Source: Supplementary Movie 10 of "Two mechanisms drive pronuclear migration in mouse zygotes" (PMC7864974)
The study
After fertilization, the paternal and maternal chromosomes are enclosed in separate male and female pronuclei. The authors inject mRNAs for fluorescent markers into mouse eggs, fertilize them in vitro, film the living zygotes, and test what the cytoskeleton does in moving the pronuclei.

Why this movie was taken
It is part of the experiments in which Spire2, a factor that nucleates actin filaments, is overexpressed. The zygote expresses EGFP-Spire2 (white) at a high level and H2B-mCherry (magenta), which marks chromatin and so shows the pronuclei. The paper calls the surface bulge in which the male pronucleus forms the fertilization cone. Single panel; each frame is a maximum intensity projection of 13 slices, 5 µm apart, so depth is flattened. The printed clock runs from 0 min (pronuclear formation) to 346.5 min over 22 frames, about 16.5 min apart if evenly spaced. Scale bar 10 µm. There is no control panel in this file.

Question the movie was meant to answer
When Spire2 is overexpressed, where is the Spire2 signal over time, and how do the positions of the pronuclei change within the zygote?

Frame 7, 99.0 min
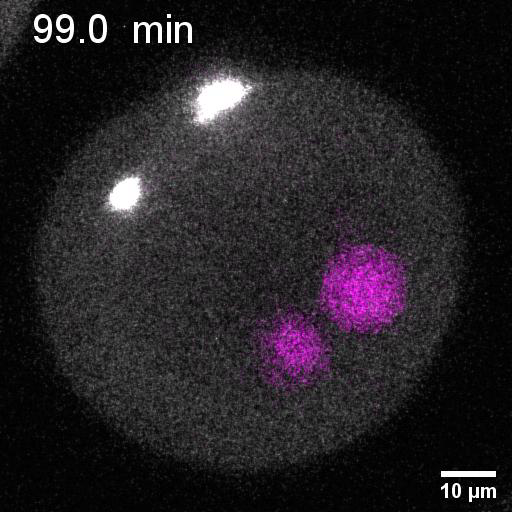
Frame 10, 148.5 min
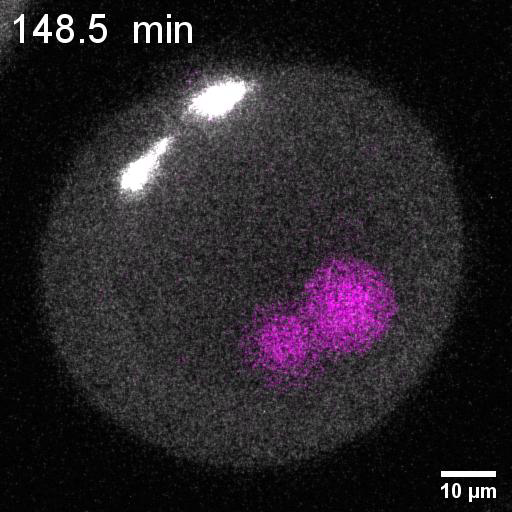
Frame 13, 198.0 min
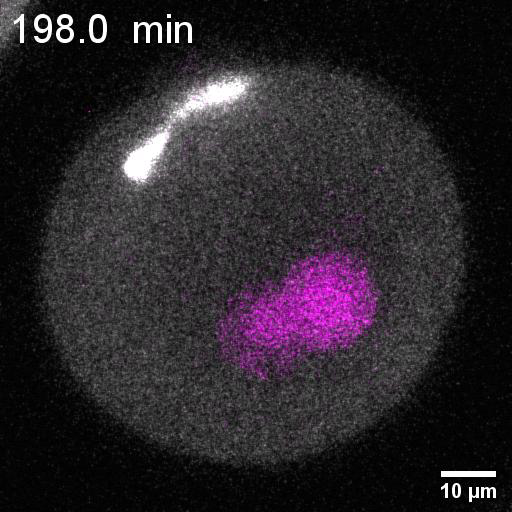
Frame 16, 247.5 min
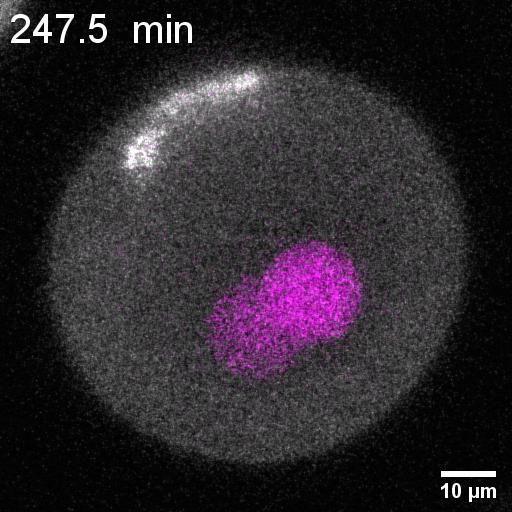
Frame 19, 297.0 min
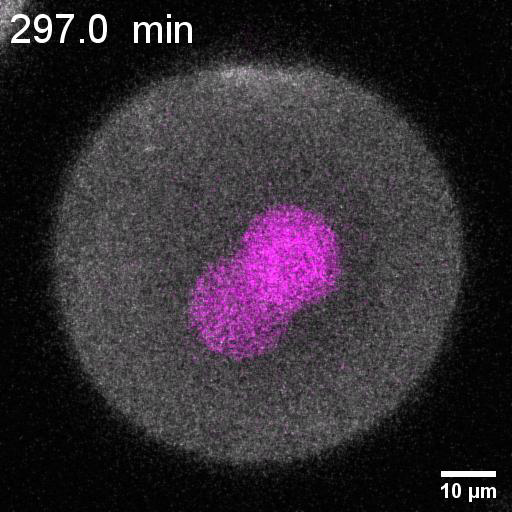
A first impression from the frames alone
The pronuclei reverse when the Spire2 clusters change shape from gathering to spreading, not when they fade. Seen: the pronuclei move away while Spire2 foci gather into compact bodies (frames 3-7). They stall as the flank cluster elongates (frames 8-10). They creep back from about frames 10-11, when the cone-site cluster begins to flatten along the cortex and while both clusters are still bright. Return speeds up as the arc thins and disappears. The notes found it puzzling that return precedes fading; cluster geometry fits the timing better than brightness. Inference: inward pushing or flow may need compact or converging cortical actin, with spreading along the cortex switching it off before Spire2 leaves. Alternatively, a rising centering force starts the return by coincidence.

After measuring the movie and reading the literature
Overshot pronuclei return before Spire2 patches fade
In a mouse egg overloaded with Spire2, the two pronuclei overshoot the centre and start back while the Spire2 patches are still bright, as in 2 of the 3 returns seen in two eggs, but patch shape does not explain it because in another return the patch spread during the outward push and tightened during the return.

Tests that could not be run come first. No F-actin or microtubule signal, force measurement or unclipped 3D data accompanies these movies, so cause is untested throughout. Group: two overexpressing zygotes with three returns, plus a third (Movie 12) with no clear return.

In Movie 10 the two pronuclei shoot past the egg's centre, stall and drift back. The first reader proposed that the return begins when the Spire2 clusters change from gathering to spreading. Along the axis away from the clusters, the pair stalls about 16 µm beyond centre in frames 7-10 and retreats from frame 11. The cone-site cluster lengthens from 13.1 to 17.4 µm at that step, and summed signal falls later, about 195 against 145 min. So the coincidence is real on that axis. Measured to the cell centre, however, the pair is already returning from frames 7-8, as it slides and rotates. Display saturation hides early dimming: saturated area starts to shrink at frame 11. A skirt outside the core does not dim then, but spreading confounds it.

Shape fails elsewhere. Spreading accompanies 1 of 3 returns. In Movie 11's second event the patch spreads to about 50 µm while the pair is pushed out and compacts to about 26 µm during the return. In Movie 12 a patch becomes a broad sheet without a clear return.

Return before fading holds in 2 of 3 returns. The exception, Movie 11's first event, follows a drop in the old patch and coincides with a new one, as the paper describes. Movie 10 has no clear far-side patch; the largest far signal is about a tenth of the clusters.

My preferred reading, a push that wanes until background centring wins, is only moderately supported (about 40%). Outward speed drops to about zero near 42-43 µm from bright patches in Movies 10 and 11 (second event), but in the other 2 of 4 outward events the pronuclei moved fastest at 38-50 µm. The early return has a normal medium-phase speed, but the late return, 0.08-0.19 µm/min, exceeds the slow phase of wild-type zygotes. Faster return after Spire2 loss also fits release from residual push.

The source paper reports overshoot, bounce and later centring. Supplementary Fig. 5 was unavailable. What is left is a narrow timing point: in two cells, a return began while its Spire2 patch was still bright.

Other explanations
Loss of push through fading, partly hidden by clipping: about 25%. For: saturated area starts falling at f11; the fastest return follows loss of signal; in Movie 11's first event the top patch fell (excess 237 to 136, 2.5-3.0 h) before the return at 3.25 h. Against: the Movie 10 skirt does not dim at f11, cone-site saturation recovers at f12, and Movie 11's second return starts with the patch still bright and rising, excess 723 at 4.75 h to 1153 at 6.5 h.

Shape switch (first reader): about 8%. For: length against velocity, rank correlation -0.69, n=12 frames of one cell; the fitted lengthening (107 min) precedes the return. Against: elapsed time -0.77 and background -0.75 do as well; Movie 11's second patch spreads to 49.6 µm while the pair is driven out (-18.1 to +13.9 µm) and compacts to about 26 µm as it returns; Movie 12's largest piece grows 48 to 585 µm2 with no clear return.

Bounce off the far cortex or a new far patch, as the paper reports for five cells: about 17%. For: Movie 11's first return coincides with a new patch. Against in Movie 10: no far-side patch above other cortex except 19 versus 14 at f10, about a tenth of the cluster level. Contact out of the projection is not excluded.

Growth, rotation or projection alone: about 10%. Rotation and sliding are real, but an 18 µm return is large for them.

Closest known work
PMC7864974 (source, opened in part): nearest. Same: Spire2 focusing, overshoot, bounce with a new patch, later centring. Left as new: only the timing, that 2 of 3 returns start while the old patch is still bright.
PMC4725770 (opened in part): an F-actin/Myosin-Vb meshwork coarsely centres mouse pronuclei. Same: background centring. Differs: no Spire2 overexpression in the passages read.
PMC7054987 (opened in part): an activity gradient centres oocyte nuclei and droplets and can counteract an opposing process. Differs: oocyte, no cortical patch.
No paper on cluster shape reversing pronuclei was found in the six searches, which cover open papers only.

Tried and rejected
First two-disc fit diverged and was discarded; refitted with per-frame starts. First Movie 11 tracking took the polar body as a pronucleus from frame 21; redone with it masked. Skirt brightness as an unclipped proxy is confounded by spreading and undefined after f16 at the cone site. Claim that the whole return matches control speeds was withdrawn: the late part is faster. Claim that push falls with distance in general was narrowed to 2 of 4 events. Rank correlations use 12 autocorrelated frames of one cell and are descriptive. Patch areas and lengths are projected and threshold-dependent; Movie 12 distances are from a fixed point.

